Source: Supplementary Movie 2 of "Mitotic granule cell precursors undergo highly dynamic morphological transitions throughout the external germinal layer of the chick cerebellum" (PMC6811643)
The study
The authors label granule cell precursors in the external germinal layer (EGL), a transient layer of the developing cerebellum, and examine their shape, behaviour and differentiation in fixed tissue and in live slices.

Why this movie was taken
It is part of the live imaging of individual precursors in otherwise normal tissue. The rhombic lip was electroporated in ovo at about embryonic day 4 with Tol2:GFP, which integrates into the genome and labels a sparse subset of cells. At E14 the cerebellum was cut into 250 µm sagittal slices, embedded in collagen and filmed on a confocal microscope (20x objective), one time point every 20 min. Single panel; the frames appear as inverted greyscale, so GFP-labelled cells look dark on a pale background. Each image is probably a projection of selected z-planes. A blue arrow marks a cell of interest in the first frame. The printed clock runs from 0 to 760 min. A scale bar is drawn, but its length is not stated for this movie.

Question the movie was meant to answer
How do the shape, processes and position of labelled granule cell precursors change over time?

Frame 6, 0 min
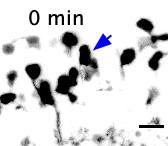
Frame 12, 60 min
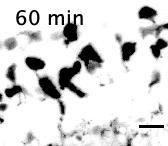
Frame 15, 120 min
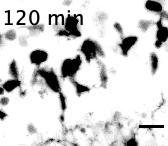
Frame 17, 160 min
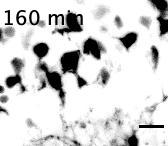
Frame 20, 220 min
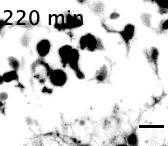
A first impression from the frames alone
A precursor with a long inward process dismantles it, rounds up and probably divides. Frames: this cell has the longest inward process on view at 0-140 min. It loses the process by 180 min, is spherical at about 220-320 min, and loses that outline by 340-380 min as a cleft appears beside a tapered body. Known: a long inward process is usually read as a sign of cell-cycle exit and radial migration. Inference: the cell was still cycling, so process length would be a poor sign of commitment, or an early migratory state can be reversed before mitosis. Overlap hides the cleavage, so the division is probable only.

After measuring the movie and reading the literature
Precursor drops long process before it probably divides
In one filmed cell, a young cerebellar precursor with a long inward-pointing arm lost the arm within about three hours, became a ball and very probably split in two; the source paper already shows this very cell as an example of process loss before division.

Two limits first. This is one cell, and the test that would prove its division, separating the daughters in the z-stack, cannot be run on a saturated projection.

Granule cell precursors were classically thought to grow long processes only after leaving the cell cycle. The first reader noticed a deep cell with the longest inward process in view, which lost it, rounded and probably divided.

The process loss and rounding are in the pixels. At 0-20 min a line runs at least 40 px from the soma towards the fibrous zone. It is shorter at 40-100 min, long again at 120 and gone at 180 min. Registration excludes drift as the whole cause, but projections were made from hand-picked planes, so the dip and return may be partly artificial. The soma goes from 26 by 11 px to a sphere of 16.6 by 16.3 px at 240 min; the outline breaks at 340 and a cleft is visible by 380 min. The arrowed cell is the positive control: round at 240-340 min, two clear bodies at 380.

Several measurements cut against a simple reading. Two distal strands are present at 0 min, and the one that outlasts the process is not the one carrying the cell's dark swelling. About 12 µm of process is therefore safely the cell's own. Total dark area does not rise at the supposed division, three neighbours overlap it, and daughters could not be followed.

The source paper supplies what the pixels lack. The legend says two dividing precursors retract all processes. Figure 3G' is this field flipped vertically, with arrows on the arrowed cell and this one, captioned minutes before cytokinesis. In the paper 16 of 16 live dividing cells rounded, and it argues that elaborate processes do not signal cell-cycle exit. Both other movies show the sequence, 2 of 2, but neither with an inward process.

What remains is direction. The model figure draws inward processes only on postmitotic cells. Yet Figure 5C already shows a mitotic cell with a long vertical process, so even this is close to published. Whether a migratory state was entered and reversed is untested: no marker was imaged, and the soma moved about as much as the tissue. Searches found nothing closer than the source. The finding is real for this cell, and in substance already published.

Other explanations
1) The sphere never divides; the two profiles are the adjacent triangular profile plus the re-spread cell: about 10%. For: the triangle touches the sphere and merges into the left body; group area flat or falling. Against: timing, cleft, authors' arrow.
2) The whole process belongs to another cell or fibre: about 7%. For: some distal thread persists. Against: the thick proximal part is continuous with the tapering soma at 80-160 min and goes as it rounds.
3) Only the distal thread is a separate fibre: about 60%. For: two strands already at 0 min and the surviving line is the other one (one time point). Against: a shed remnant would look similar, and the thread fades (70 at 180 min, 30 at 320).
4) Drift or plane selection removes the process: about 7%. For: variable projections, early drift. Against: soma and distal thread stay visible when the middle is empty. Plane choice explaining just the 40-120 min dip and return: about 35%.
5) Death-associated rounding: under 3%; no fragments, tapered bodies follow.

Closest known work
Nearest: PMC6811643 (source, opened): same cell, same sequence, same conclusion; only the time course and the apparent inward direction of this cell's process are left unsaid, and Fig. 5C already shows a mitotic cell with a long vertical process. PMC8211449 (mouse Plexin-B2, opened for keyword passages): altered precursor motility; the passages seen do not describe retraction before mitosis. PMC7843939 (granule cell review, opened for keywords): no relevant passage found. Abstract only: PMC4571082 (division plane of mouse granule progenitors) and PMC3602602 (delayed non-apical mitoses of chick retinal horizontal progenitors). Migrating neuroblasts that retract processes and divide are cited by the source; those papers were not opened.

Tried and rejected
Total dark area as a division test: falls through the event, uninformative and if anything against. Grey levels inside bodies: saturated. Following daughters after 420 min: watershed pieces change each frame. Matching Fig. 2E-H to this cell: none. Pure drift as the cause of process loss: rejected after registration. One uninterrupted 16 µm process: narrowed after two distal strands were found.

